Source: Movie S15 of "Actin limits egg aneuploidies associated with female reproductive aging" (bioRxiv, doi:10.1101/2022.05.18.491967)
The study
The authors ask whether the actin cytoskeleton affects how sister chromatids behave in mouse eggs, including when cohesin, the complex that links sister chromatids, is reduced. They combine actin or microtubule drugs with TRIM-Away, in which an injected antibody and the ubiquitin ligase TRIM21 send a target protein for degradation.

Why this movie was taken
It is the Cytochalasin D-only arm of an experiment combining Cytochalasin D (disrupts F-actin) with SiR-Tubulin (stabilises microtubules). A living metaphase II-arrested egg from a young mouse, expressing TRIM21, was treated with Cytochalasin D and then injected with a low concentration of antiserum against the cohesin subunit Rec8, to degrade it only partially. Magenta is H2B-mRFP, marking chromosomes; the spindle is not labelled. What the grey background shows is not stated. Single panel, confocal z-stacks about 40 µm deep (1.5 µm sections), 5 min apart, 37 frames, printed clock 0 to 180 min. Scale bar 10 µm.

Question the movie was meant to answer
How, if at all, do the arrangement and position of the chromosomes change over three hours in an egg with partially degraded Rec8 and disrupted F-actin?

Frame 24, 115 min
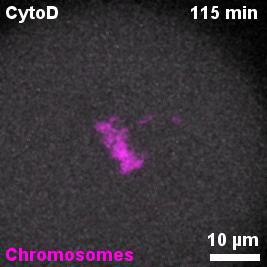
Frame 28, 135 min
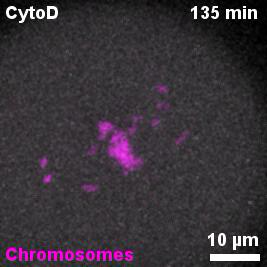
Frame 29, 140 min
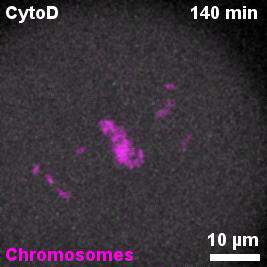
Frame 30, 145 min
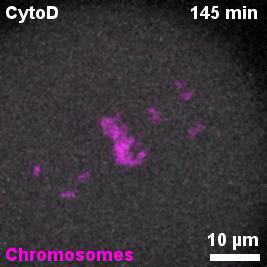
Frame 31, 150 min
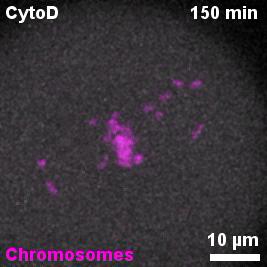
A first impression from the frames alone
Sporadic escape turns into a near-collective release within about 10 min. Seen: for about two hours only one to a few small H2B-mRFP bodies are free at a time. Between 125 and 135 min about ten appear on both sides, while a plate of about 11 µm stays behind. Established: cohesin loss without separase need not be synchronous, and normal anaphase moves all sisters together. Inference: this sits between the two. Rec8 may have crossed a threshold shared by several pairs, early failures may have shifted load onto neighbours, or separase may have been partly activated. Steady, independent failure of pairs would not readily give such a jump, though one egg cannot exclude chance.

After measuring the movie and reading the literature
Burst of freed chromatids after partial cohesin loss
In two of three filmed mouse eggs with weakened chromosome glue and no actin filaments, several chromatids left the chromosome row within about ten minutes after a long spell of sparse escape, but such clusters are also expected if pairs fail independently at a rising rate, so a shared trigger is not shown.

When cohesin is degraded rather than cut by separase, sister pairs are expected to part one by one. The first reader saw something between that and anaphase: two hours of sparse escape, then about ten bodies free within ten minutes, with the plate left behind.

The tests that would settle the cause (Rec8 level, separase activity, kinetochores, release times in many eggs) cannot be run on these movies.

The event is there. Free peaks never exceed 4 up to 125 min, then number 7 at 130 and 9 at 135 min, on both sides. A second measure that ignores plate orientation puts the largest gain in the same ten minutes at all three thresholds. Total H2B signal stays flat while the plate loses about a tenth, so the bodies came from the plate, which keeps its length and is not clipped.

It is smaller than described. Net gain is five to eight bodies, about three pairs. The 125 min frame follows some returns from four free at 100-105 min, so some may be leaving again. Several are already detached beside the plate at 125 min.

Two of three actin-disrupted, partial-Rec8 eggs show a late cluster: S15, and S7 between 145 and 155 min, when visible free bodies roughly double, although its automatic count rises only by 3-5 and its signal fades. My first pass missed S7. The third, S8, releases gradually from 40 min. Neither of two DMSO eggs shows a burst.

The statement that independent failure would not readily give such a jump is not supported. With six to eight pairs failing independently at a rising hazard, three fall within ten minutes in 36-90% of runs and four in 5-47%; at constant hazard 14-33% and 1-3%. TRIM-Away loss is described as gradual, so a rising hazard is the natural null, though I chose its shape. Against my reading, four or more is uncommon per egg under milder hazards, and S7 is a second cluster.

A local cascade is not excluded: at the burst most detached bodies lie at the upper plate end (5 of 6, 6 of 8, 5 of 7 at 130-140 min), but none of the earlier ones to 95 min did, and those at 40-50 min triggered nothing. Nothing here tests separase.

The paper shows this arm but plots a bounding volume, not releases (Figs 2, 4, S4). Arrested HeLa cells follow the same course of few first, then many, and oocytes show a sharp rise below about half REC8. I read this as a real cluster of failures, most likely ordinary, on a falling cohesin level.

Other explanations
(a) Local weakening or load transfer at one plate end. For: detached bodies on the upper half number 5 of 6 at 130 min, 6 of 8 at 135, 5 of 7 at 140 and 3 of 4 at 125. Against: 0 of 11 detections at 35-95 min were upper, and those at 40-50 min were followed by no burst; detections are not independent (sisters, repeats), and which end of the plate lost signal could not be measured. About 15%. (b) A shared, near-synchronous Rec8 threshold. For: steep rise in separated chromatids below about 50% REC8, late clusters in 2 of 3 eggs. Against: S8 is gradual; plates remain. It shades into the best explanation, as a threshold over unequal pairs is a rising hazard. About 12%. (c) Partial separase activation. For: movement to both sides. Against: plate of about 11 µm remains after the burst and free bodies wander. No readout. About 4%. (d) Change in spindle pulling or orientation: plate tilt 20 degrees at 110 min, 31-38 at 115-145 min, turning back later; spindle unlabelled. About 7%. (e) Artefact or entry from outside the stack: signal conserved, no splice, threshold-robust. About 2%.

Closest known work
Nearest in form: PMC3149067, PLoS One 2011 (opened by keyword): arrested HeLa cells; a few chromosome masses leave first, then increasing dispersion and spindle rotation, paired sisters left at the equator, reduced by taxol. Same: few first, then many, plate kept. Different: mitotic, no induced cohesin degradation. Nearest in system: PMC12618256, Nature Aging 2025 (opened by keyword): separation stays low until REC8 is below about 50%, then rises to 4 and 8 chromatids at 60 and 90 min of treatment; CytoD accelerates scattering; it says TRIM-Away depletion is gradual, not synchronous. Different: population means. PMC9858517 (opened by keyword): published version of the source; says some chromatids cycle between spindle sides (its movie S15; not checked to be the same file). PMC6168270, JCB 2018 (opened by keyword): fly embryos, disjunction only after over 80% cohesin loss. PMC13061044/PMC13175033 (abstract openings only): fission yeast anaphase synchrony without separase feedback. Left as new: only the within-egg timing of the cluster.

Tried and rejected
Entry from outside the stack: rejected, total signal conserved. Splice or repeated frames: rejected. Plate clipping: rejected, correcting my first filing. First axis-based counts for S5, S7 and S9 and still S7, S9 and early S8 in a check: rejected for wrong axis or scale; replaced by the core-distance measure, which is itself unreliable once the plate dissolves (S9, late S7). Fixed-frame plate profile: rejected, plate moves. Positive controls: the counter finds the visible pair at 40-45 min in S15, 0 before it, and the gradual release in S8.

